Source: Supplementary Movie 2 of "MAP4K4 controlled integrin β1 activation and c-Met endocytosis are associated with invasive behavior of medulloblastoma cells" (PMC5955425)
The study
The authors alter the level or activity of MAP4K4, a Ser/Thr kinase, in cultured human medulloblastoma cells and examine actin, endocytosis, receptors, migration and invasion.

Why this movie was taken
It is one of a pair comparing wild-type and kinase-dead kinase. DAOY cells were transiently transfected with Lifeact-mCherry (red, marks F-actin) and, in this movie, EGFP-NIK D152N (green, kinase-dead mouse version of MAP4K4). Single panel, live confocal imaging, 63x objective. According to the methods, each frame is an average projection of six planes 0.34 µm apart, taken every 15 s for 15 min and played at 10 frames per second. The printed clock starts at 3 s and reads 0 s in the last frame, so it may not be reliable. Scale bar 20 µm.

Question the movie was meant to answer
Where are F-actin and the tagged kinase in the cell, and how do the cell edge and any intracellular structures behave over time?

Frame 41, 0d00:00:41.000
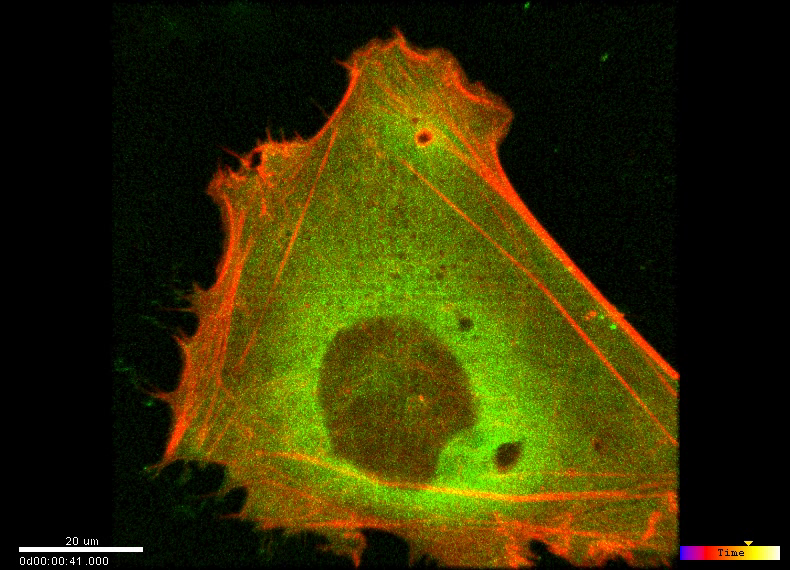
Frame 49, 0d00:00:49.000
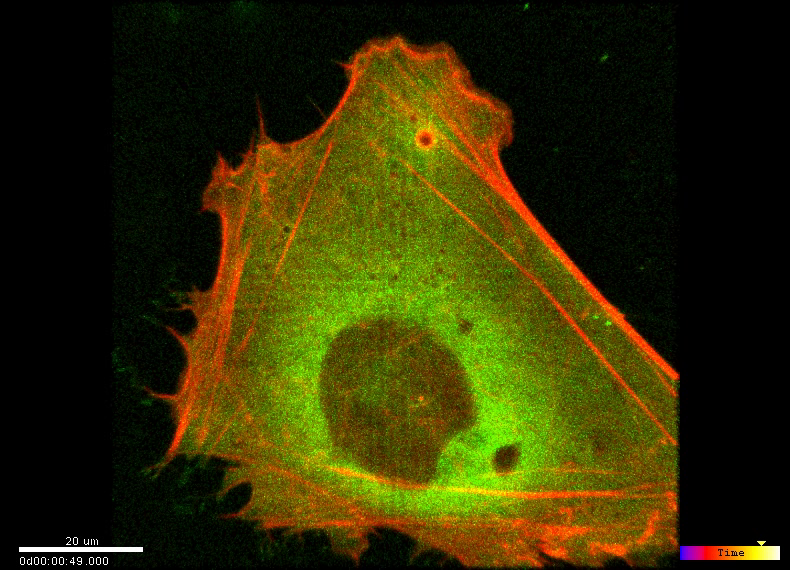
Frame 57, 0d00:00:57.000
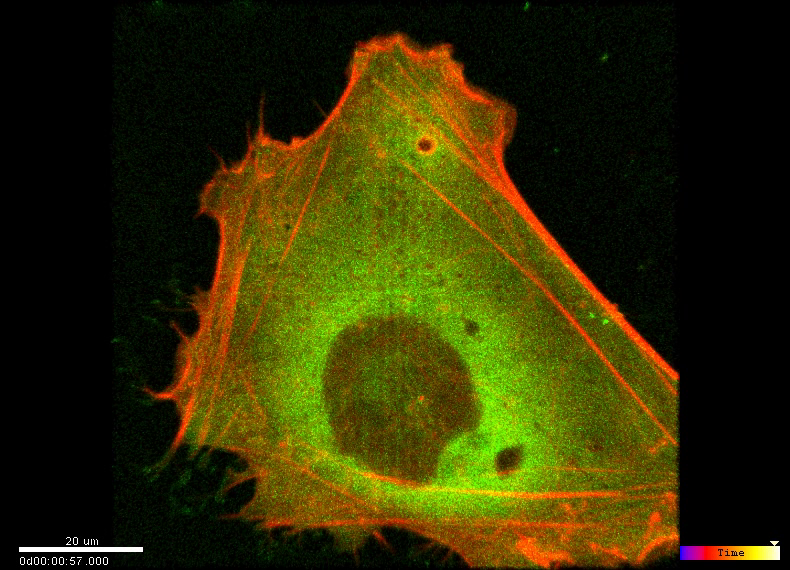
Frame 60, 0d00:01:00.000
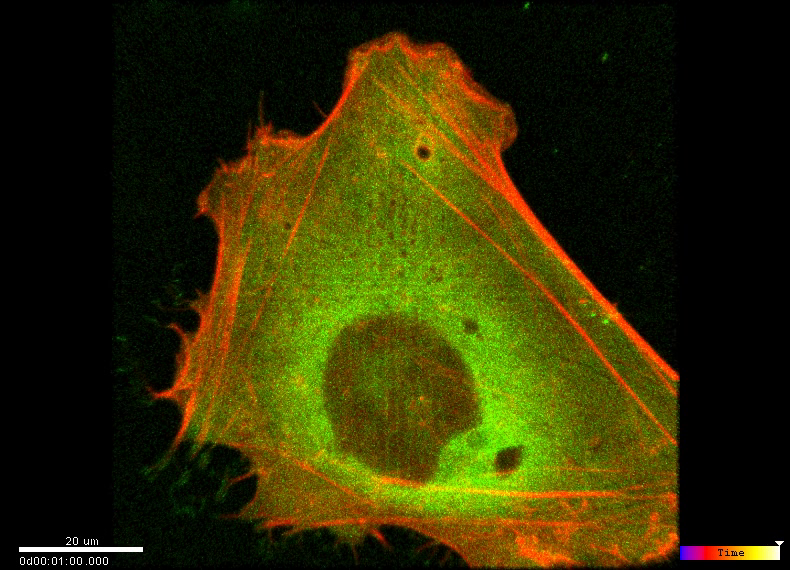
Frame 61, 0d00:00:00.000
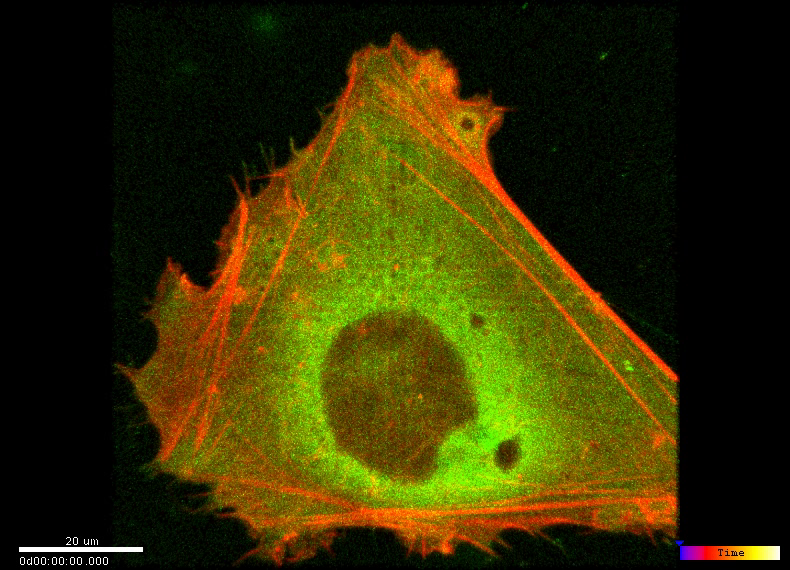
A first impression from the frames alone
The vesicle lumen leaves its actin ring behind. Seen: the dark lumen sits inside a Lifeact ring until about frame 57. In frames 59-60 it lies eccentrically and further inward, while a fainter crescent or ring stays on the tip-facing side and encloses cytoplasm that contains EGFP. Established: young macropinosomes in other cells can be pushed out through a gap in their actin coat (PMC8590015). Inference: this is a similar exit, but it comes after a coat that lasted minutes, far later than the usual brief coat of a new macropinosome. The background does not mention it. The vesicle's identity and the driving force (coat contraction, a comet-like push or a motor pull) are unknown.

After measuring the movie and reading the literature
Vesicle shifts inward as its actin shell thins
In one cell, during the last 45 seconds filmed, a fluid-filled vesicle that had worn an actin shell for minutes moves about 1 micrometre inward as the shell thins, leaving an empty actin loop on the side facing the cell tip.

One event in one cell is at issue, and the tests that would show its mechanism (single planes, fluid marker, inhibitors) cannot be run on this movie.

A large vesicle, seen as a hole in the EGFP-kinase signal, sits in the upper protrusion of a DAOY cell inside a bright Lifeact ring. The first reader saw the hole leave its ring at frames 57-60. The pixels confirm it. The lumen moves 1.1 um inward, mostly in one 15 s step, while neighbouring fibres and the nucleus stay within 0.15 px. The tip-side wall stays. Two actin walls become three, and the lumen lies between the inner two. The empty lobe has cytoplasmic levels of EGFP, five times the lumen's. Total coat actin was already falling before the move, and it became one-sided at frames 57-58, while the contrast of a nearby fibre held steady. Defocus, drift or a second fluid-filled vesicle are poor explanations.

Three results limit the reading. A thin rim still travels with the lumen. The vesicle moves toward the weaker half of its coat but 51-71 degrees away from its weakest point, so passage through a visible gap is not shown. Speed and coat change are uncorrelated over the coated period. I therefore commit to 'slips to one side of an unevenly thinning coat', and leave gap, squeeze, push and pull untested.

The history adds something. The vesicle shows no clear ring in frames 1-3, crosses a bundle of fibres that hide its edge, and has a ring from about frame 18. The coat then lasts about 10 min with one partial dip at 43-44. A second dip at frame 30, which had suggested repeated cycles, was an artefact of centring the measurement on the lumen and is withdrawn.

The paper prints this event: the last panels of the kinase-dead series in Fig. 4A show it, with time labels out of order. Its text mentions only F-actin-decorated vesicles and slower trafficking. The supplements do not describe it.

The phenomenon is known: newborn macropinosomes squeeze through gaps in their actin coat and leave it behind (PMC8590015). What is left as new is timing: here the coat was acquired late and lasted minutes, in 1 of 1 vesicle. The wild-type movie gave no clear exit (0 of 1), but its vesicles are too small to exclude one, so nothing ties the event to kinase activity.

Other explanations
1) Coat disassembly plus new, thinner actin on a vesicle moved by something else; loop a dying remnant, no squeezing (about 20%). For: travelling rim; direction mismatch; coat refilled once after frame 43. Against: one-sided thinning precedes the step. The movie separates this poorly from the main reading.

2) Tilt or focus change in the six-plane average (about 5%). For: no single planes. Against: nearby fibre contrast 77-84 throughout, red and green holes within 0.8 px in frames 58-60, lumen area steady; tilt alone would not add a third wall.

3) Second small vesicle or fission (about 4%). Against: lobe not dark in EGFP, lumen does not shrink. A very thin or small vesicle could be missed.

4) Separate cortical loop (about 1%). Against: top wall lies at the old ring's position.

Lateral drift is excluded, and a splice within frames 57-60 is not supported (frame differences flat, clock in order).

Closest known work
PMC8590015 (opened), nearest: Phafin2-positive nascent macropinosomes squeeze through gaps in a Lifeact/FilaminA coat and leave it behind (gaps shown for 18 cells with Lifeact, 20 with FilaminA). Same: one-sided coat, move inward, actin left behind. Different: there, a step of newly formed macropinosomes in a Phafin2 phase of about 40 s; here, a vesicle visible without a clear ring in frames 1-3, coated from about frame 18, moving out after minutes. What is left as new is this timing in one vesicle.
PMC6023832 (opened): acinar endocytic vacuoles with complete, asymmetric or fenestrated F-actin coats; rupture through a gap, not movement of an intact vacuole.
PMC8654373 (search abstract only): CapZ loss raises F-actin around early endosomes.
PMC5955425 (source, opened): prints the event without describing it.

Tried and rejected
Repeated 3-4 min coat cycles (claimed in my first draft): withdrawn; the frame 30-32 dip does not survive a centring-independent measure, leaving one partial dip at 43-44. Exit at the weakest point of the coat: not supported, 51-71 degrees off. Lumen jumps coupled to coat loss: none (rho -0.08, shift-test fraction 0.37); frame 43's jump is tip-ward. Single-circle ring fit: failed on the figure of eight. Drift, defocus, channel offset, second vesicle: not supported; the large perinuclear vesicle did show a red-green offset of 2.3 px and the small one 0.3 px, so the channel control is mixed, but at the vesicle itself it is under 1 px. Clear exits in the wild-type movie: none. Literature searches for repeated coat flashing: no closer match.

